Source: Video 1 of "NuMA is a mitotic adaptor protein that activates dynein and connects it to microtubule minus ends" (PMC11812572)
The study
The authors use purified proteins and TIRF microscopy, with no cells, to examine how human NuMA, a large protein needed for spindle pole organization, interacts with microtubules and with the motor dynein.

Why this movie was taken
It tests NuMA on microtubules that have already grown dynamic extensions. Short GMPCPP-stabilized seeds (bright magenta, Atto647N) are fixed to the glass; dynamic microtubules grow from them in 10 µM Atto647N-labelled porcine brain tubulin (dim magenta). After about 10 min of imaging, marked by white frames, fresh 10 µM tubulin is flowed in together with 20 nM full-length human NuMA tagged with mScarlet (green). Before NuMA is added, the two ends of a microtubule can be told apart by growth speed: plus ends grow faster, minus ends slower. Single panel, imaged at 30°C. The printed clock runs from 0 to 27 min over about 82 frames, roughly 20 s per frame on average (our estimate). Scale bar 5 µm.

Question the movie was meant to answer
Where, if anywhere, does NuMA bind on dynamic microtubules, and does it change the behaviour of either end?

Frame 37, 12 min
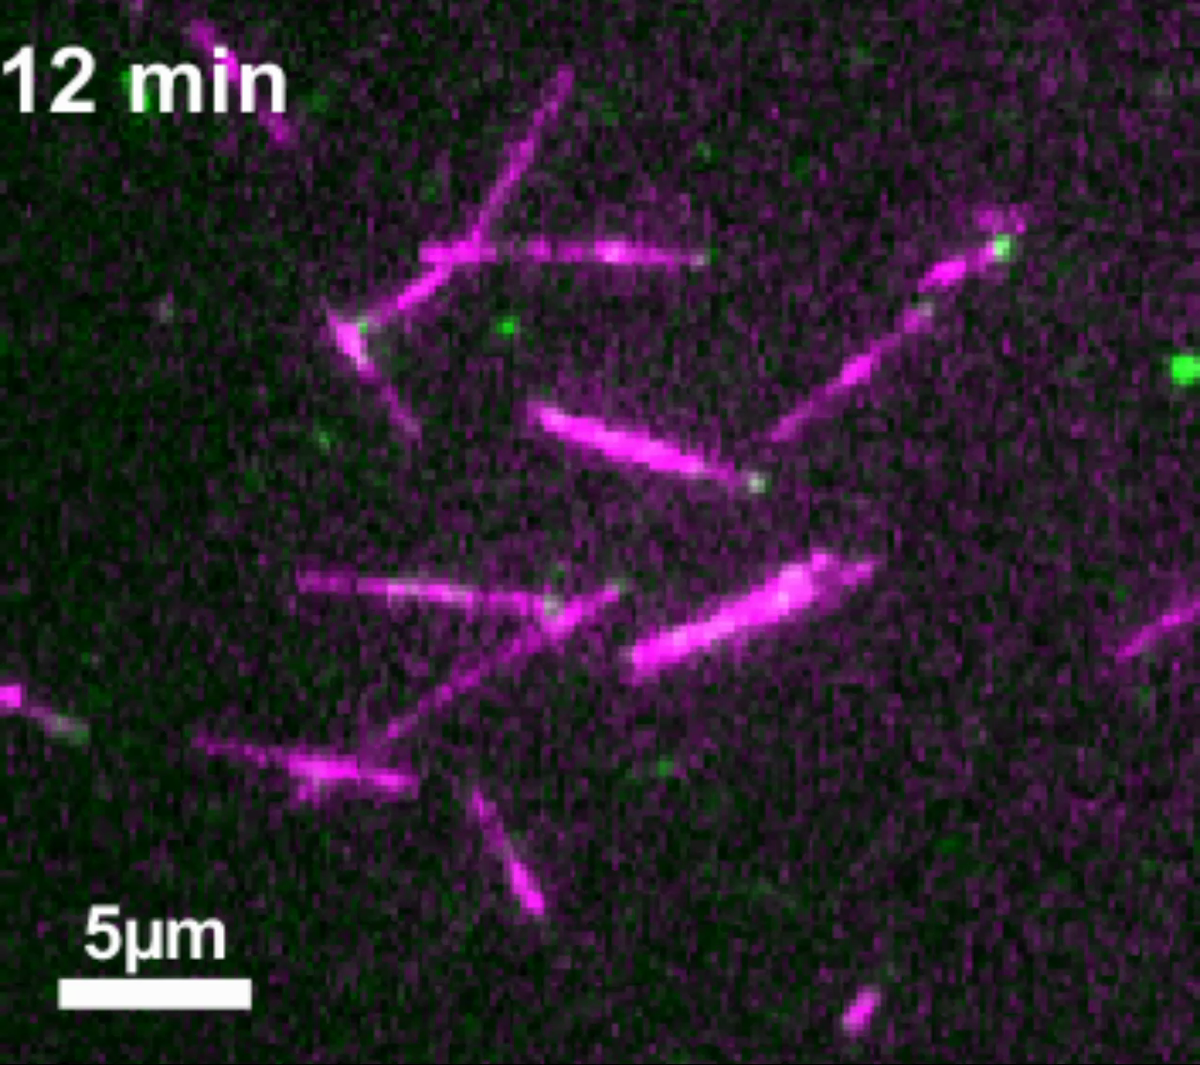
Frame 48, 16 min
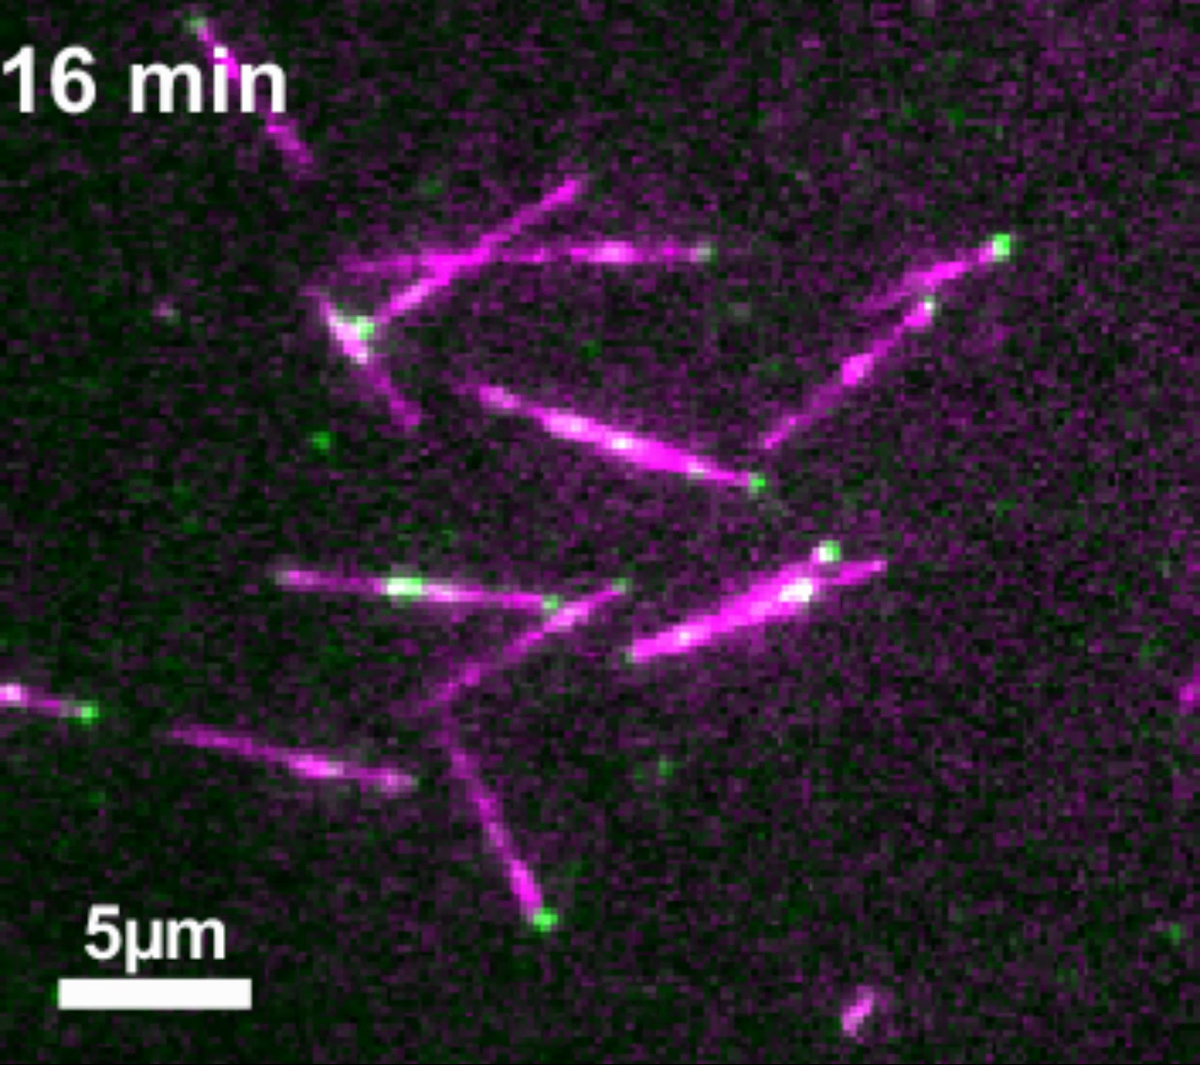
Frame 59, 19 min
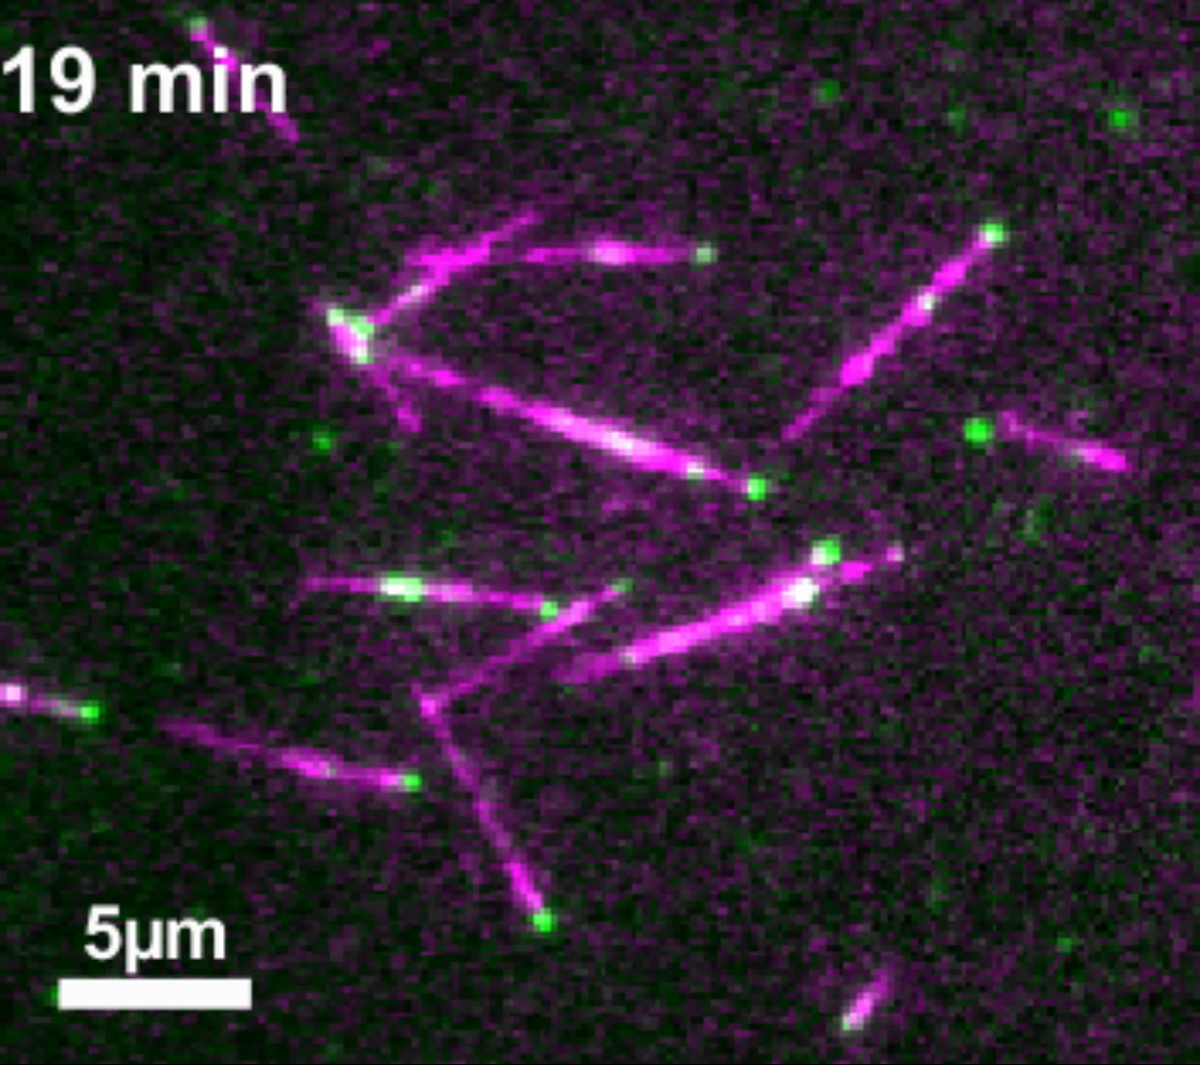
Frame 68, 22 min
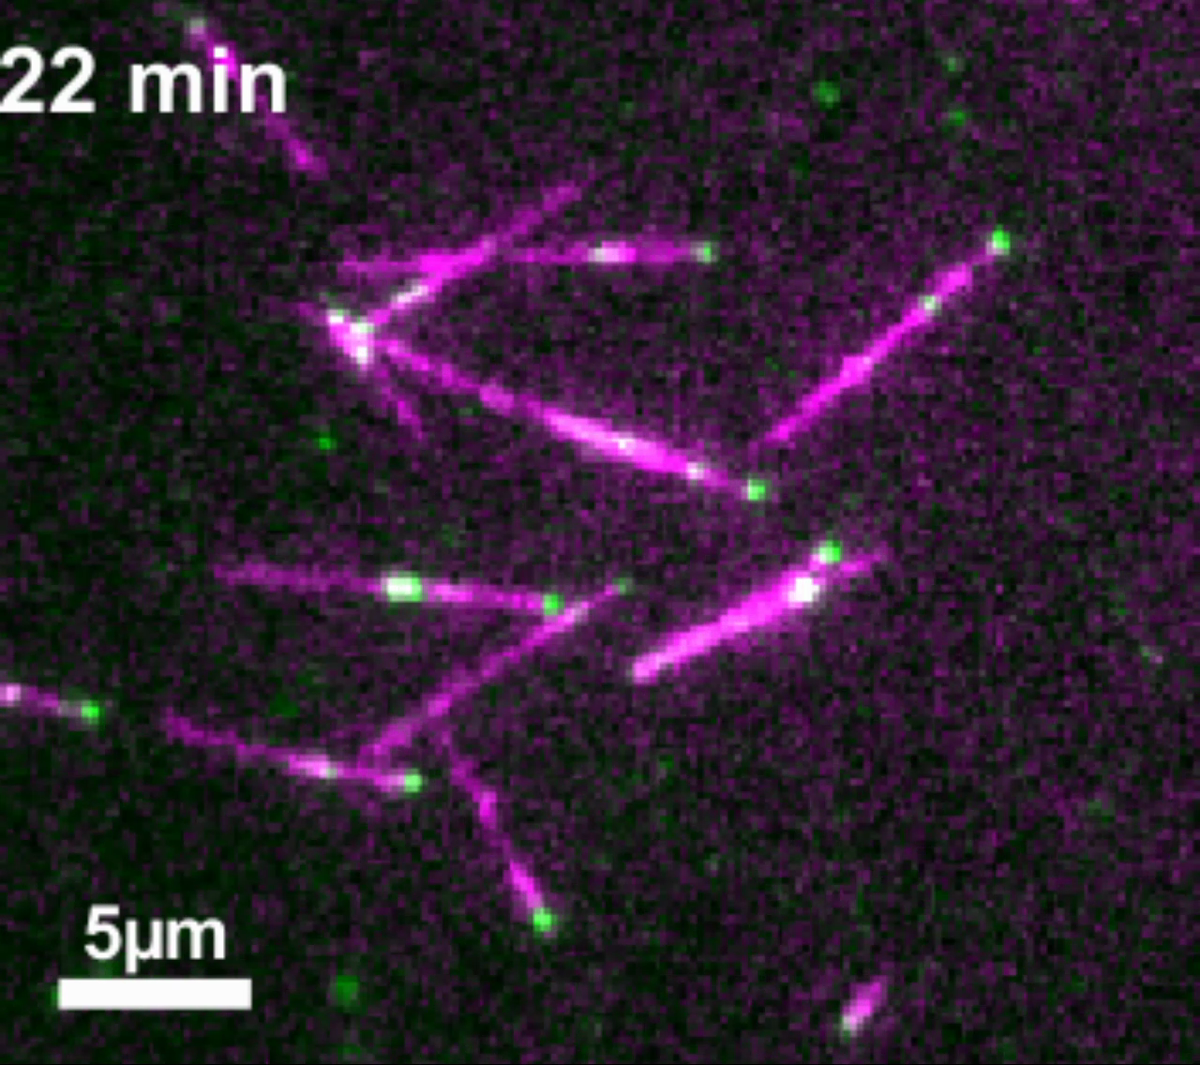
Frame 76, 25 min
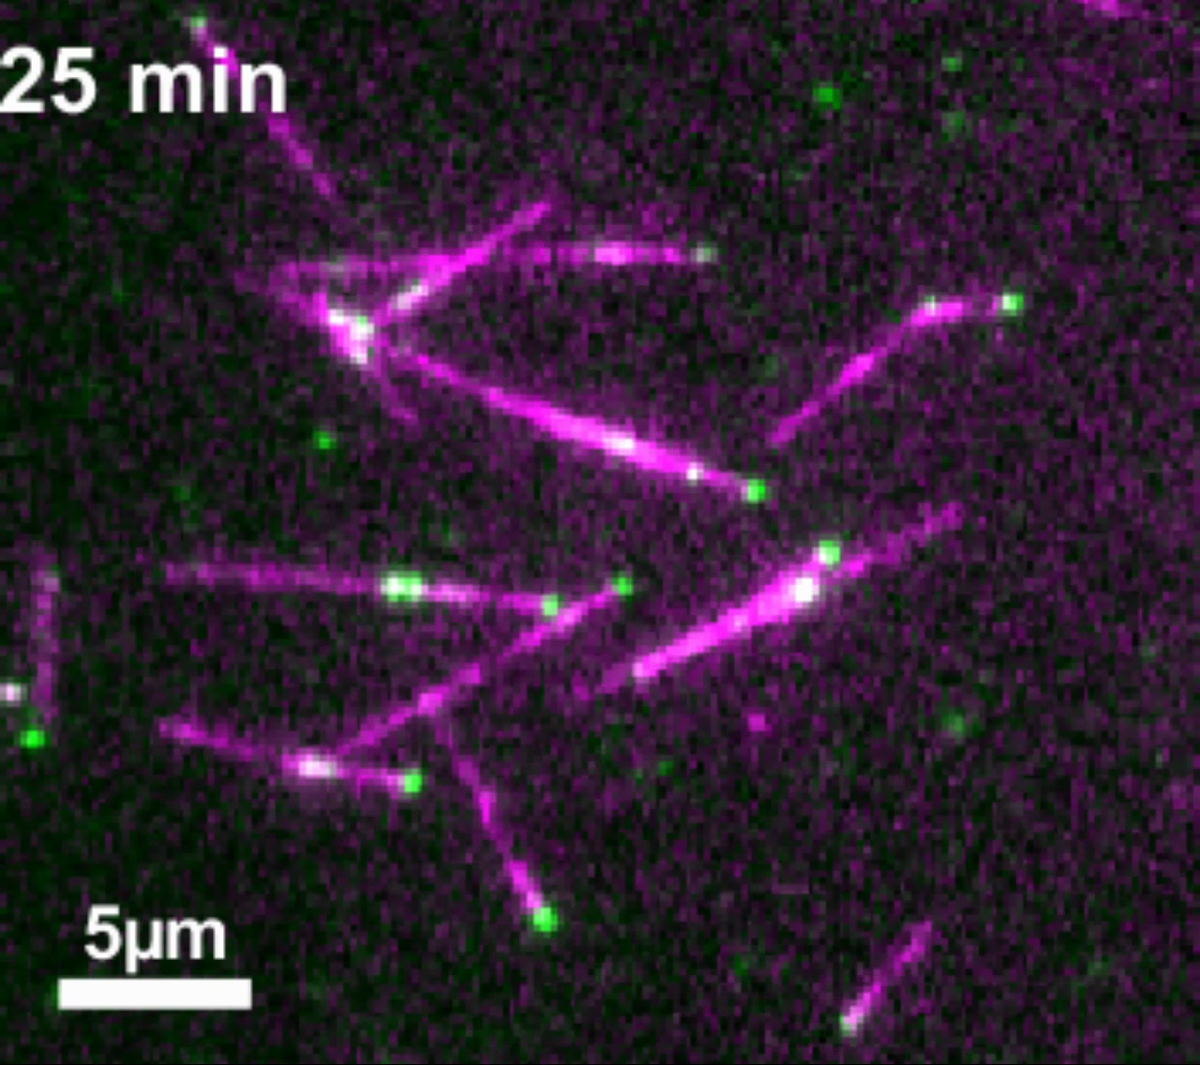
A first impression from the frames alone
A probable plus end stays silent for about 10 min after NuMA arrives, then restarts. Seen: before the exchange this seed repeatedly carried an extension of several micrometres. From frame 37 to about frame 65 it is only a stub of roughly seed length, with NuMA signal over much of it and brighter at the lower end. By frame 70 an extension is visible, and it reaches a few micrometres by frame 82. Other microtubules regrew within about 4 min of the exchange. Inference: plus-end outgrowth from a NuMA-coated GMPCPP seed may be delayed even though elongation is normal once started. Chance, a damaged or stuck seed end, or an extension tilted out of the TIRF layer could look the same.

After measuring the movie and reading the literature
One microtubule pauses ten minutes before regrowing
After NuMA was washed in, one microtubule stayed at or near seed length for about ten minutes, with one short failed attempt, before growing normally; another in the same field waited at least four minutes with no NuMA, so a chance delay is the simplest reading, although only two ends could be compared after NuMA.

A GMPCPP seed is a ready-made template, but tubulin must still establish a growing tip on it, which can take minutes near the concentration used here. Does one plus end that stayed near its seed for ten minutes after NuMA arrived show an effect of NuMA, or this ordinary wait? The decisive test, waiting-time distributions with and without NuMA, cannot be run: after exchange only 2 of 9 microtubules exposed a bare plus-end seed tip.

The pause is real. The zone 1.3-1.9 um from seed centre falls from 58.6±2.5 to about 3 grey levels through frame 62, then rises to 85. Sustained growth begins at frames 64-69 and runs at 8.7±0.5 nm/s, within the paper's plus-end range. It advances from the seed tip, so a tilted, hidden extension is very unlikely, although such hiding occurs elsewhere earlier in this movie.

'Silent' overstates it. The tip is bare for about 5 min, carries a 0.3-0.6 um extension in frames 52-59, loses it, is bare again in frames 60-63, then grows. The first reader named such growth-and-collapse cycles as refuting the idea; this one is near the resolution limit.

Waiting also happens without NuMA. The central seed's plus end was bare for at least 4 min before exchange, then grew at 9.6±1.1 nm/s; another end waited about 1 min. The central seed is bright and may be a bundle. Published Fig. 4G shows a plus end resting at the seed before NuMA and growing from a NuMA-bright seed afterwards.

Some measurements lean the other way. The same seed was bare in 0 of 30 frames before NuMA and 18 of 46 after. Of the two ends at risk after NuMA, the slower carried more NuMA in its last 0.6 um, 29 against 16. Two ends cannot establish a correlation. NuMA-rich seeds elsewhere in the field were never bare, so they do not count against an effect.

In the passages I read, the paper does not measure this wait; it reports velocities and calls plus ends mostly unaffected. Seed waiting-time distributions are established: without CKAP2, half-maximal nucleation within one minute needed 6.85 µM tubulin, and thresholds depend on assay conditions.

Seen: one long wait, interrupted by a short attempt, then normal growth. Untested: its cause. I infer a chance wait at the template (about 75%), with seed-tip damage and a NuMA effect each near 10%.

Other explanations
1. NuMA at the plus tip delays outgrowth (about 10%). For: the wait follows NuMA; tip NuMA is higher on A than F (29 against 16); the seed was never bare before; NuMA binds seeds. Against: NuMA-free waits exist; growth restarts with lower-end NuMA undiminished; upper-half signal is weak; bright seeds grow in Fig. 4G. Seeds D and J carry more tip NuMA (59, 159) but were never bare after frame 37, so they do not test outgrowth.
2. Seed-tip damage or surface contact after the flush (about 11%). For: one seed, slow creep first. Against: normal growth later; no direct evidence.
3. Extension tilted out of the TIRF layer (about 3%). For: C and E extensions appear suddenly near frames 17 and 9; A's distal part fluctuates. Against: the zone next to the seed was visible in every frame before exchange, is at zero in the stub phase, and the restart advances from the tip.
4. Display scaling or lower free tubulin (about 1%). Magenta background fell after exchange, but other extensions stay visible and growing.

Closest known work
Nearest: PMC8798059 (opened passages): time-to-nucleate distributions from GMPCPP seeds, with and without CKAP2. Same kind of event; different protein, and CKAP2 shortens the wait. Left as new: only that one plus end waited this long in a NuMA movie.
PMC11812572 (source; opened): same assay, minus-end capping, seed binding, plus-end speed mostly unaffected; no outgrowth lag found.
PMC11623564 (opened passages): 100 nM NuMA C-terminus stops minus ends with little or no plus-end effect; no seed lag in the passages read.
PMC7338055 (opened passages): seed-templated assembly against tubulin concentration, dependent on assay conditions; cites Wieczorek et al. 2015, which my searches did not find.

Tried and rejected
Rejected from my first version: that NuMA-rich seeds D and J 'regrew at once'. A check shows their plus tips were never bare after frame 37, so they say nothing about lag. Also discarded: E's bare frames 1-9 (its extension appears suddenly, so it was hidden), J's pre-exchange bare frames (too dim and intermittent to trust), I's post-exchange hits (seed edge misplaced at a crossing). Tested: hidden faint extension, none; spliced frames, only six white ones; seed drift, NuMA-marked edge stays near -0.65 um. The call-39 measure does detect visible bare episodes in B and F. Searches found no protein reported to delay outgrowth from seeds in this way and no NuMA case.

